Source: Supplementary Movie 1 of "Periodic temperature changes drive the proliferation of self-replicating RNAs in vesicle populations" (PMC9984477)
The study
The authors encapsulate RNAs, including ribozymes, in giant unilamellar vesicles (GUVs) made of the phospholipid POPC, as protocell models, and put mixed vesicle populations through freeze-thaw cycles. There are no living cells.

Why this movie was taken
It follows vesicles by confocal microscopy on the microscope stage while the sample thaws. The sample was frozen by pouring liquid nitrogen into neighbouring wells; thawing at room temperature began once the nitrogen had evaporated. GUVs contained 900 mM sucrose and 3 µM of the dye Alexa Fluor 568 NHS ester; the solution outside was 900 mM glucose. Red is the membrane lipid dye Atto 647N-DOPE. The blue signal is presumably the Alexa Fluor 568 content dye, but the caption does not say so. Single panel; the printed clock runs from 128 s to 364 s, about 1 s per frame. A scale bar is shown, but its length is not given in the available text.

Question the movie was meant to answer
What, if anything, happens to the vesicles while the sample thaws?

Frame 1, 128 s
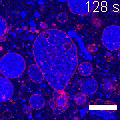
The protocell models here are giant vesicles, each a POPC bilayer around 900 mM sucrose and a water-soluble dye. An intact bilayer passes water readily but holds back sugars and dye, and the equimolar glucose outside keeps osmotic pressure roughly balanced while the denser sucrose makes vesicles sink together. Freezing upsets this: growing ice excludes solutes, so vesicles are typically squeezed into concentrated unfrozen channels and osmotically dehydrated, and melting then dilutes their surroundings. The movie asks whether membranes stressed this way leak, burst, fuse or simply recover.

At 128 s many vesicles remain closed compartments, with Atto-labelled membrane outlining interiors that hold more of the presumed content dye than the medium. Their dye levels differ widely, from the brightly filled vesicles at the edges to paler small ones, which could reflect uneven encapsulation or leakage during freezing. The large central vesicle is teardrop-shaped rather than round, so its membrane is not under uniform tension; it probably has spare area or is pressed by neighbours. It encloses small dye-poor vesicles and touches a paler vesicle along its flank, yet a membrane boundary and a dye step still separate them. Dye patches outside, including an elongated one lacking a clear membrane, may be leaked contents or solute-rich channels; one frame cannot tell, nor show whether ice remains.

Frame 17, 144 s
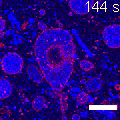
The large vesicle now shows an internal compartment walled off by bilayer and nearly as dye-poor as the medium. A membrane-rich patch appears inside it at about 136 s, and by 141–144 s this has become a membrane ring around a dark core. The compartment is probably a nested vesicle or an inward fold holding outside solution. I doubt it formed in seconds: several neighbours also show smaller cross-sections without brighter dye, and the two small inclusions disappear, as expected if thawing shifts the focal plane from a compartment's cap toward its middle. Real inward folding of slack membrane remains possible. Osmotic shrinkage fits less well, since meltwater should swell vesicles.

The large vesicle keeps its dye, and its paler flank neighbour stays distinct, so neither bursting nor fusion is evident. The membrane-rich body at its tip now appears as a narrow strand. The elongated external dye patch persists, which argues against freely diffusing leaked dye and favours a confined channel or solid structure.

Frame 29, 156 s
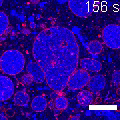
The large vesicle probably has a dent in one face rather than a sealed inner compartment. From 144 to 154 s the dye-poor core widens and opens through the vesicle's flank, leaving a C-shaped, dye-filled rim with broad, hazy membrane, as expected when a plane grazes a sloping bilayer. The core is as dye-poor as the medium, so outside solution probably fills it; this corrects my earlier nested-vesicle reading, although the opening alone could also be real deformation.

Between 154 and 156 s the dent vanishes, while neighbouring vesicles widen and others appear together. That is best explained by an abrupt focus shift to a plane nearer the vesicles' middles, not by swelling or resealing. Here the large vesicle is a continuous, dye-filled body with small inclusions, pressed against several neighbours. Membrane still separates them, so close packing has not yet produced visible fusion. The straight paired dye bodies drop out of this plane, suggesting structures at another depth, perhaps on the glass.

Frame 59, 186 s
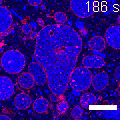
The large vesicle now shows a second dye-poor pocket, probably another inward fold or another part of a bent one, rather than the earlier dent returning unchanged. As focus jumps at 155–157 s, the optical plane leaves the dent, crosses a dye-filled level at 156 s and meets a bilayer-lined slit at 157 s, when the bright round neighbour's section is near its widest. Filled lumen therefore separates the two pockets in this view, though they could connect elsewhere or the slit could have formed recently. From 161 to 186 s the slit shortens, rounds and ends as a hazy membrane patch. The same neighbour's section narrows by about a tenth over these seconds, as expected if the focal plane slides past the blind end of a fold, although partial unfolding as thawing restores volume could contribute.

The cavity stays dye-poor until it closes, and the vesicle does not visibly pale, so there is no sign of bulk leakage. The vesicle now looks longer and pear-shaped, narrowing between its flank neighbours, so its membrane is probably still slack enough to be moulded by contact. A small vesicle at its broad end shares a membrane-rich contact, but its bilayer and paler contents remain separate: adhesion or crowding, not fusion.

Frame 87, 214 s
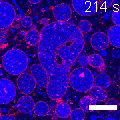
The large vesicle is probably remodelling its inner membrane into a curved tube or sheet-like fold. A dye-poor core with its own bilayer appears by 188–191 s and widens until 198 s, while neighbours' sections narrow and the external dye strand returns; focus sliding back toward the level of the earlier dent explains this part well. At 199 s the focal plane jumps again, since neighbours widen or appear together and the strand vanishes. From 200 to 214 s, however, the bright round neighbour keeps its section within about 2%, yet a hazy membrane band sharpens into an arc that joins two dye-poor cores. At nearly the same section at 161 s there was a single open slit. Steady focus makes real movement of the fold likelier than a changed view, although the whole vesicle could also have tilted. Whether the fold still opens to the medium cannot be seen here.

The vesicle keeps its dye, so this excess inner membrane has not made it leak in bulk. Its narrow end now reads as a lobe behind a waist, with no clear septum and similar dye on both sides. Slack membrane moulded by neighbours could explain this, as could an earlier fusion, which this movie has not shown. The touching neighbours remain separately bounded.

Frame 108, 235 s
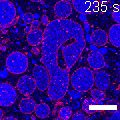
The large vesicle now reads as a body folded back on itself, with a thin cleft of outside solution, rather than a separate tube, between its main trunk and a dye-filled flap. From 214 to 235 s the two dye-poor cores lengthen along the membrane arc and nearly join into one bent slit, lined by bilayer on both faces. By about 228 s its lower end reaches the flank at the waist, so the cleft probably opens there, though a thin membrane contact could still close it. Dye is equal in flap and trunk, which remain continuous around the slit's far end.

The cleft has probably really opened. Focus does drift, since the bright vesicle opposite narrows in section by about 14% and the small one at the shoulder fades out. But when that bright vesicle had the same section at 191–194 s, the large vesicle held only a small round core; now the dye-poor area is two to three times larger. Slack bilayer folding inward, or a flap swinging away from the trunk, would do this. Dye patches gather near the shoulder, but their sharp, lasting edges argue against a burst. The large vesicle keeps its dye, and its touching neighbours stay separate.

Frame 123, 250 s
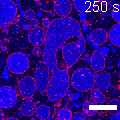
The large vesicle now looks like three lobes joined by narrow bridges and wrapped around a single bent cleft of outside solution. At 240 s the vesicles shrink in section together and the external dye strand reappears; this reverses by 242 s, so focus jumped briefly. In that deeper or shallower plane the two dye-poor cores merge into one hook, supporting the folded-body reading.

From 242 to 250 s the flap rounds up and the cleft's upper arm reaches closer to the outer flank, thinning the bridge between flap and trunk. The bright round neighbour's section stays within a few per cent, so drift is a poor explanation and slack bilayer is probably being remodelled here. Dye along that bridge also falls by 249 s, as expected when a link becomes narrower than the optics can resolve. The neck at the waist still carries dye at nearly its earlier level, although it looks slimmer. I see no membrane sealing either bridge, and dye is similar in all lobes, so division is not shown. The flap's tip still meets the waist at a membrane-rich contact: adhesion, probably, rather than fusion.

Several neighbours become more oval or flat-sided, perhaps from crowding or motion during scanning, but stay dye-filled and separate.

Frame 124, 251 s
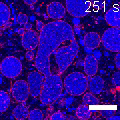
The vesicles probably did not rearrange in this second; the whole sample appears to have shifted relative to the optics. Every vesicle moves by about the same distance in the same direction, and the external dye patches move with them. Local flow, or melting that released a few vesicles, should have changed their spacing instead. Because the shift is shared, it cannot show whether the vesicles are free in liquid or still held in place.

The large vesicle keeps its folded, three-lobed body, with both arms of the dye-poor cleft, the narrow bridges and the membrane-rich contact at the flap's tip. Slight widening of the cleft's lower arm is too small to separate from a change in focal plane. Some neighbours that looked flat-sided at 250 s are rounder and others squarer, so part of that shape change was probably scan distortion rather than crowding. Touching vesicles remain separately bounded and dye-filled, with no fusion or bulk leakage visible.

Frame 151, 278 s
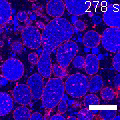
The large vesicle has probably closed two of its bridges, first at the waist and then at the flap, leaving at least three bodies in this plane. Between 252 and 255 s dye drops out of the link between limb and lower lobe, and membrane caps the lobe; by 260 s a strip of medium lies across the waist. The flap's bridge to the trunk thins more slowly and is a membrane-lined seam by about 264 s. Focus drifts through 251–267 s, as sections shrink and the external dye strand returns, so these seconds alone could mislead. At 268–269 s focus jumps back, and the bright round neighbour regains the section it had at 246–250 s, when both bridges were open. Both separations persist there to 278 s, which favours real closure over a changed view. The flap's seam is narrow, so that closure is less certain. The limb's neck also pinches at 264 s but is a broad connection again by 269 s, so flap and lower lobe could still join by a thread at another depth.

Slack bilayer could allow such necks to close without bursting, and the lobes keep similar dye, consistent with a shared interior earlier. A hazy, membrane-rich body now occupies the cleft, perhaps a small vesicle entering focus.

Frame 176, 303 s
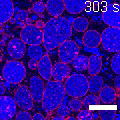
The large vesicle has probably divided at its last visible bridge, leaving its limb as a separate closed body. The neck, broad at 278 s, is a thin waist by 282 s. By 286 s membrane caps both sides, and tapered tips face each other across the gap. During these seconds neighbours keep nearly constant sections, so the closing is hard to blame on focus. Focus then drifts until about 299 s, as sections shrink and the external dye strand returns longer, and recovers by 303 s as sections widen and more vesicles appear. The gap outlasts both changes, which further favours fission over a plane-dependent view, though a fine tether or a link at another depth could remain.

Slack bilayer could pinch this way without bursting, and the daughters keep similar dye, so any scission was largely leak-free. The flap draws out a tail toward the membrane-rich body until 299 s; at 303 s the flap is rounder and that body is a distinct dye-filled vesicle. A flank neighbour lies flattened against the trunk along a membrane-rich contact: packing or adhesion, without visible fusion.

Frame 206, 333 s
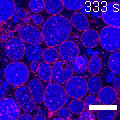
The separated bodies are relaxing toward rounder shapes, which supports real division at 303 s. The trunk's tapered tip retracts by about 318 s, and the trunk becomes a smooth oval of nearly unchanged width, so a larger focal section alone is a poor explanation. The limb's tip blunts as well. Once a neck closes, bending elasticity and membrane tension tend to erase such points; water entering as the medium dilutes could add tension. Both keep their dye.

A closed, dye-filled vesicle now occupies the gap between them. It begins as hazy membrane at 308–313 s, becomes a ring by 318 s and then widens. The bright round neighbour's section narrows by only about 3% from 309 to 333 s, so focal drift is too small to reveal this body. It has probably moved or been squeezed into the plane as the tips withdrew. It could be a neighbour or another daughter; its gradual, cap-first appearance argues against formation here. The vesicle beside the limb also reveals a membrane-bounded, dye-poor inclusion.

Membrane-rich specks shift within several vesicles, so their interiors are probably liquid. The crowded bilayers still show neither visible fusion nor bulk leakage.

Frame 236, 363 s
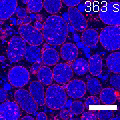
The vesicles persist as closed, dye-filled compartments, and most of the change here probably comes from slow focal drift rather than shrinkage. From about 348 s, sections narrow in bright and pale vesicles alike while the external dye strand returns; water loss should have concentrated their dye, yet none brightens clearly. The dye-poor inclusion beside the limb clouds into hazy membrane by 348–358 s and is gone by 363 s, as when focus passes its cap.

The trunk remains a smooth oval, and gaps around it widen without revealing a bridge to its former lobes. That supports division, although a fine tether could escape detection.

One vesicle near the external strand holds a distinct inner membrane ring at 338–343 s, later only haze and specks, so it is probably multivesicular; collapse of the inner vesicle is less likely but possible.

Neighbours keep their unequal dye levels across tight contacts. Within this plane and interval, thawing bilayers deform and probably divide without visible fusion or bulk leakage; earlier exchange, or small leaks, cannot be excluded.

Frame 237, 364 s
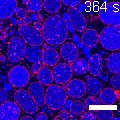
The vesicles do not visibly change in this last second: closed bilayers still hold their dye, and neighbours with unequal dye levels remain distinct across tight contacts. The former trunk stays a smooth oval with no visible bridge to its lobes, so the apparent division has not reversed in this plane. Small differences in outline are within frame-to-frame variation.

Membrane-rich specks inside several vesicles dim or shift. In one, a pair of bright specks is reduced to a single clear one. Small lipid bodies diffusing through liquid contents could do this, but so could slight focus change or noise, so this adds little to the earlier evidence for fluid interiors.

The movie therefore ends with membranes that survived thawing largely intact. Slack bilayer probably allowed division, but no fusion or bulk leakage is visible. Exchange during freezing or before 128 s, and slow leakage, remain untested here.

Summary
These protocell models are POPC bilayers that pass water readily but hold back sugar and dye. Freezing typically draws water out osmotically, leaving more membrane than is needed to enclose the remaining volume. At 128 s, most vesicles are already closed and dye-filled, and the large central one is teardrop-shaped, so its membrane is probably slack. Dye-poor pockets come and go with repeated focus drifts and jumps until about 199 s. From 200 s an arc-shaped fold forms while focus is steady, and by 235–250 s it is a cleft two to three times larger than at the same focal level earlier, wrapped by lobes joined through narrow bridges. The waist closes at 252–255 s and the flap parts from the trunk by about 264 s; both gaps persist when focus returns to the earlier level. The last visible bridge, to the limb, narrows at 282 s and is gone by 286 s. By 318–333 s the tapered tips retract, and at 364 s the bodies are rounded, as expected when bending elasticity and tension reshape independent closed vesicles. The bodies keep similar dye, while touching neighbours stay distinct.

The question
The movie answers this partly. During thawing, vesicles persist, deform and pack together, and the large one probably divides into at least three or four closed bodies without bursting. The best evidence is the bridged body at 250 s against the separated one at 269–278 s at the same focal level, the limb's closure at 279–286 s in nearly steady focus, and the rounded bodies by 333–364 s. A single plane cannot exclude fine tethers. The authors also describe fragmentation, and attribute it to local osmolarity changes; nothing imaged here reports osmolarity. Fusion and bulk leakage are not visible. Freezing is not shown here, but the companion freezing movie shows a vesicle torn open as ice grows, then a closed one about a quarter as wide. Exchange before 128 s, slow leakage and RNA behaviour remain untested.

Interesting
The brightest vesicles mostly look round, while several paler ones are elongated or flattened. Pale vesicles may have lost solute during freezing and become slack. Confidence is low, because encapsulation varies and some pale vesicles are round. Tracking each vesicle's dye and shape from before freezing would test this.

Division apparently needs no protein machinery: the bridges close and the products keep similar dye. Excess membrane area permits lobes, but in other giant vesicles neck fission was driven by constriction from membrane spontaneous curvature [PMC7021675]; here sugar asymmetry or squeezing neighbours might supply it. Confidence is moderate for division, low for its cause. Fast three-dimensional imaging, with photobleaching of one lobe before and after closure, would test continuity; varying osmolarity and crowding would separate the causes.

Neighbours with unequal dye share flattened contacts without bulk mixing, as at 303 and 364 s, so adhesion does not lead readily to fusion here. Elsewhere, freeze–thaw does mix vesicle contents; liquid-nitrogen work found lipid mixing too, whereas another study attributed exchange to transient leakiness during thawing [PMC13737446]. Such leakiness could have passed before 128 s or be too slow to see. Two-colour vesicles, imaged from freezing onward, would test when exchange happens.

